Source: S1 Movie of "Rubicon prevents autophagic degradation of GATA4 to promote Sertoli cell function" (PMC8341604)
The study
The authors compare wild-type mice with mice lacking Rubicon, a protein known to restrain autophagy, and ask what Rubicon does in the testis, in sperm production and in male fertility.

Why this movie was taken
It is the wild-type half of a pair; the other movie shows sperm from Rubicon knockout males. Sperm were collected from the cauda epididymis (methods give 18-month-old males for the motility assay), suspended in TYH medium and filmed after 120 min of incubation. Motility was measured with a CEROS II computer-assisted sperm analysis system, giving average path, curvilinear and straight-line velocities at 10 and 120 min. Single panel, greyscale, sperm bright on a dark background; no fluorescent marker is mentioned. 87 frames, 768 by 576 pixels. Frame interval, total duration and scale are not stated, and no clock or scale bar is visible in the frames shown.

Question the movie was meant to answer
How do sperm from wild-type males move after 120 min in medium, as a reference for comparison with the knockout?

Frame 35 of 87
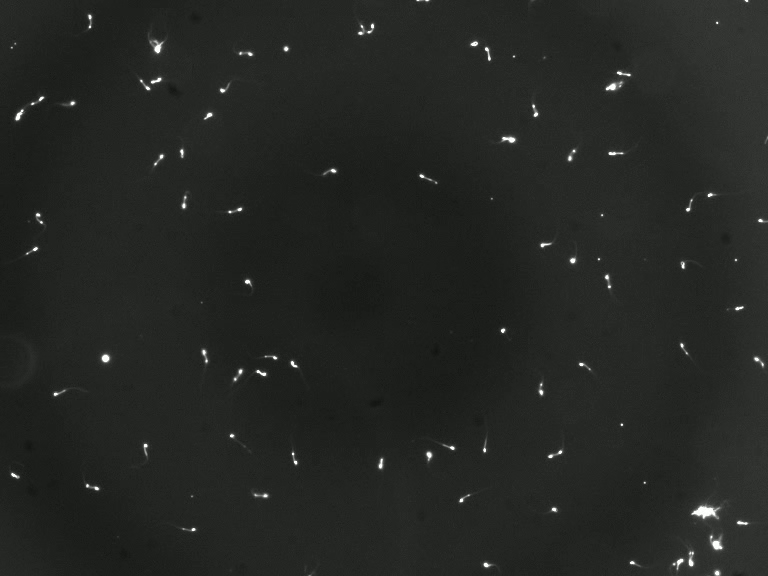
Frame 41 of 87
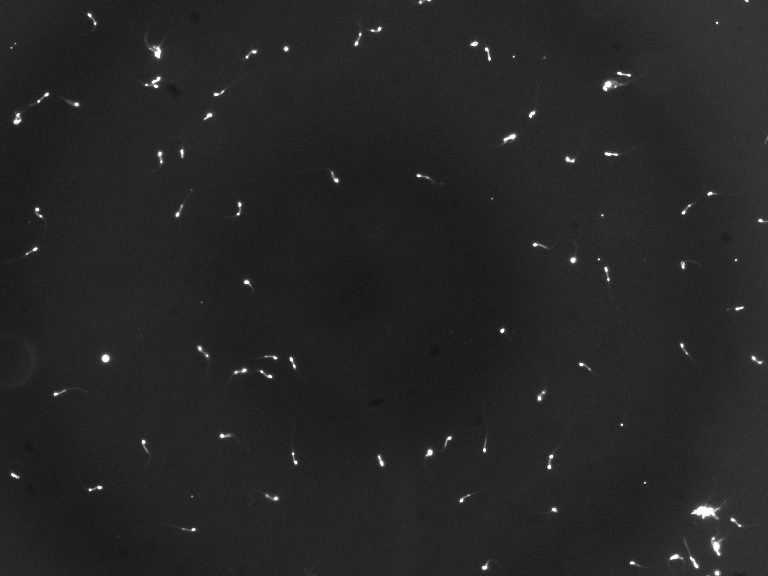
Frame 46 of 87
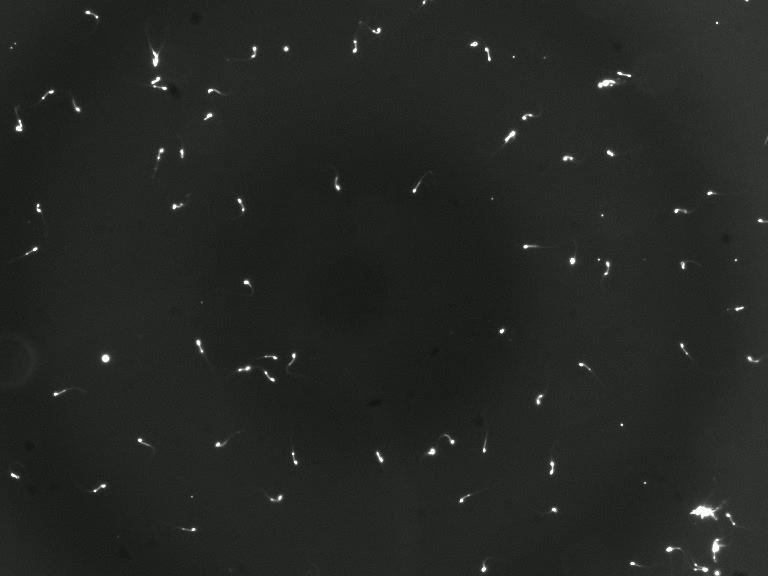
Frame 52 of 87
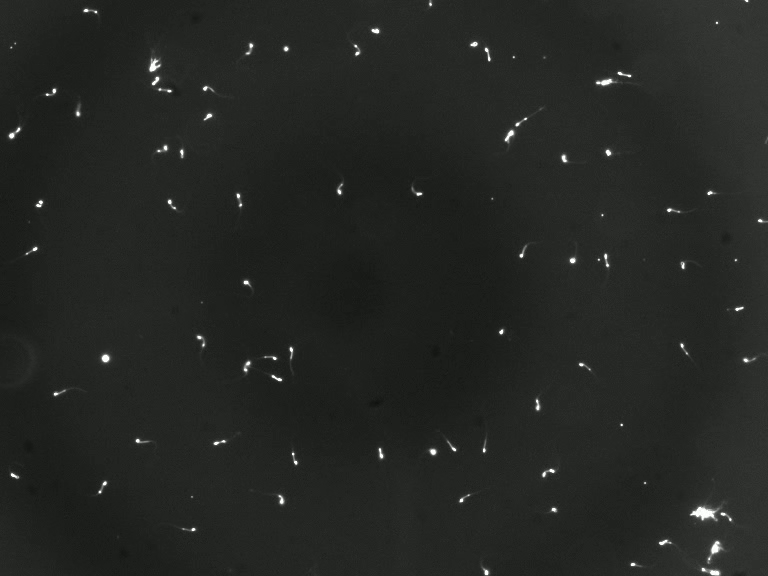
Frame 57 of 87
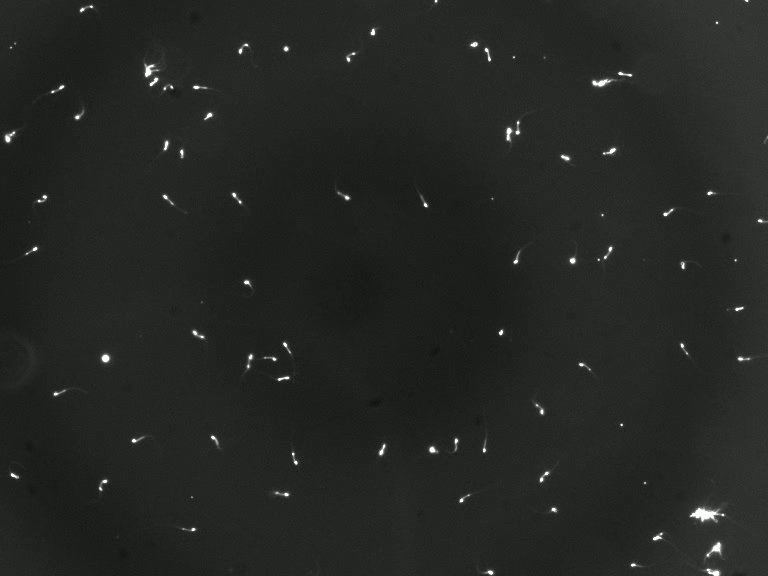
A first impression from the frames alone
One sperm reverses its sense of turning with a sudden pivot of about a right angle. Seen: from frame 30 this cell swings from head-left to head-down (anticlockwise in the image) and holds that heading with its tail trailing up and right. Within about three frames (47 to 50, the same moments as 5 to 8) the head goes to up-left, a clockwise turn, and then drifts back toward level. Its right-hand neighbour turns mainly one way. Known: non-rolling mouse sperm circle according to which side of the head is up, and principal bends can favour either side of the hook depending on the calcium or pH stimulus. Inference: the cell rolled over, switched its dominant bend side, or struck something. A fixed bias for each cell does not explain it. A spontaneous switch would act as a reorientation step, like a tumble.

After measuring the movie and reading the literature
A mouse sperm switches its turning direction twice
One beating mouse sperm turns one way, then the other, then back within 45 video frames; the cause cannot be seen here, but the behaviour fits sperm rolling over, which is already described in mice.

A mouse sperm beats asymmetrically, so a cell that stays on one side circles one way. The first reader saw one cell break this with a sudden pivot. The reversal is real in that one cell, but it is slower, double and not unusual; its cause is not resolved.

The test that would decide the cause, seeing which side of the head is up, cannot be run here. Two substitutes went against or failed. The curve of the tail did not predict turning sense in one-way cells (5 of 11 agree), and its correlation with turning in this cell (r = -0.80) does not survive a circular-shift test (p 0.16). The head was dimmer, not brighter, between the beating phases.

What is seen: the file is about two passes of one 45-frame clip, so frames 5-8 and 47-50 are one event, away from the splice. The head angle goes 230, 175, 107, 156 deg in frames 47-50. Still cells give 2-6 deg, and head and tail are distinct. But head swings of 40-90 deg recur about every four frames, and the pivot is one large stroke. Averaged over beats, the heading turns anticlockwise from 211 to 248, clockwise to 134 over about 15 frames, then anticlockwise to about 202. The neighbour turns one way throughout, as reported.

The beating comes in three episodes with the hook, by eye, to one side, the other, then the first again. Between them the head swing falls from about 35 to 7-9 deg per frame. A slow roll, taking the beat plane edge-on, would give this, and I put it at 45%. A pause would also do so, and the cell is not shorter on average in the quiet intervals, so the roll is inferred. Irregular hyperactivated beating, a true change of bend side, and loose tethering remain open. Nothing visibly strikes the cell.

Turning at least 30 deg both ways occurs in 11 of 15 cleanly tracked wild-type cells with light smoothing and 8 of 15 with heavier smoothing. Knockout cells seemed to reverse less, but this depends on threshold (8/17 v 0/9 to 5/13 v 1/4).

The source paper plots only velocities (Fig 1F-H; S1 Fig, Figs 2 and 3 add nothing on turning). Abrupt reversals of mouse sperm by sparse, spontaneous rolling were published in 2014 (PMC4354980). This is at most another, poorly resolved example.

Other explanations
1. Irregular hyperactivated beating with changing stroke size and short pauses, 20%. For: two-way turning in 8 of 15 to 11 of 15 clean wild-type cells, quiet intervals could be pauses, 120 min incubation. Against: the hook looks to one side for many strokes at a time, by eye only.
2. True switch of the dominant bend side without a roll (calcium or pH type), 20%. For: hook side changes by eye, no general shortening. Against: does not itself predict quiet intervals; no calcium or head-side readout, so untested.
3. Loose tethering, tilt or release at the surface, 12%. For: the head stays within about 30 px, bright tail spot near two positions in turn. Against: no attachment point seen; no other cell or particle touches it at 47-50.
4. Splice, lost frame or head-tail confusion, 3%. Against: the splice is elsewhere, frames 47-50 each have a twin at 5-8, head and tail are distinct.

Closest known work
PMC4354980 (Babcock, Wandernoth, Wennemuth 2014; opened), nearest: mouse sperm that roll infrequently change abruptly from a clockwise to an anticlockwise path and back after several beats; tethered cells reverse their spinning likewise; unaffected by blocking or engaging cAMP or Ca2+ responses. Same: two reversals separated by several beats. Differs: they resolve the head cheek at 100-300 fps and see a bright head at the transition; here the cheek is unresolved and the head dimmer. Left as new: nothing beyond another probable example, in an aged male's sperm in TYH.
PMC6023239 (2018 holographic study; opened): alternating roll and counter-roll; non-rolling cells circle by head side. Same principle, in 3D.
PMC9502204 (2022, CABYR and cAMP; opened): repeats that head side sets circling direction, and states that a role for CatSper in rolling was disproven, which bears on the reader's proposed CatSper block. No single sparse reversal in the passages read.
PMC8387022 (bovine rolling; opening only): rolling allows progress with an asymmetric beat. PMC3233563 (human hyperactivation in chemotaxis; opening only): related to the 'tumble' idea.

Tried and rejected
Treating 5-8 and 47-50 as two events: same frames. Geodesic bend: jumps of hundreds of degrees. Tail-centroid axis: contaminated by neighbouring cells. First KO frame order contained a jump (0.81); those KO numbers were discarded and redone (maximum step 0.21). Signed bow as a roll marker: failed in one-way cells (5 of 11 agree) and under circular shift (p 0.16). Foreshortening in the quiet phases: not found as a mean. Head brightness flash at transitions: not found, dimmer instead. 'nb2' in a check converged on the same cell as 'neigh'. Genotype difference: not robust.

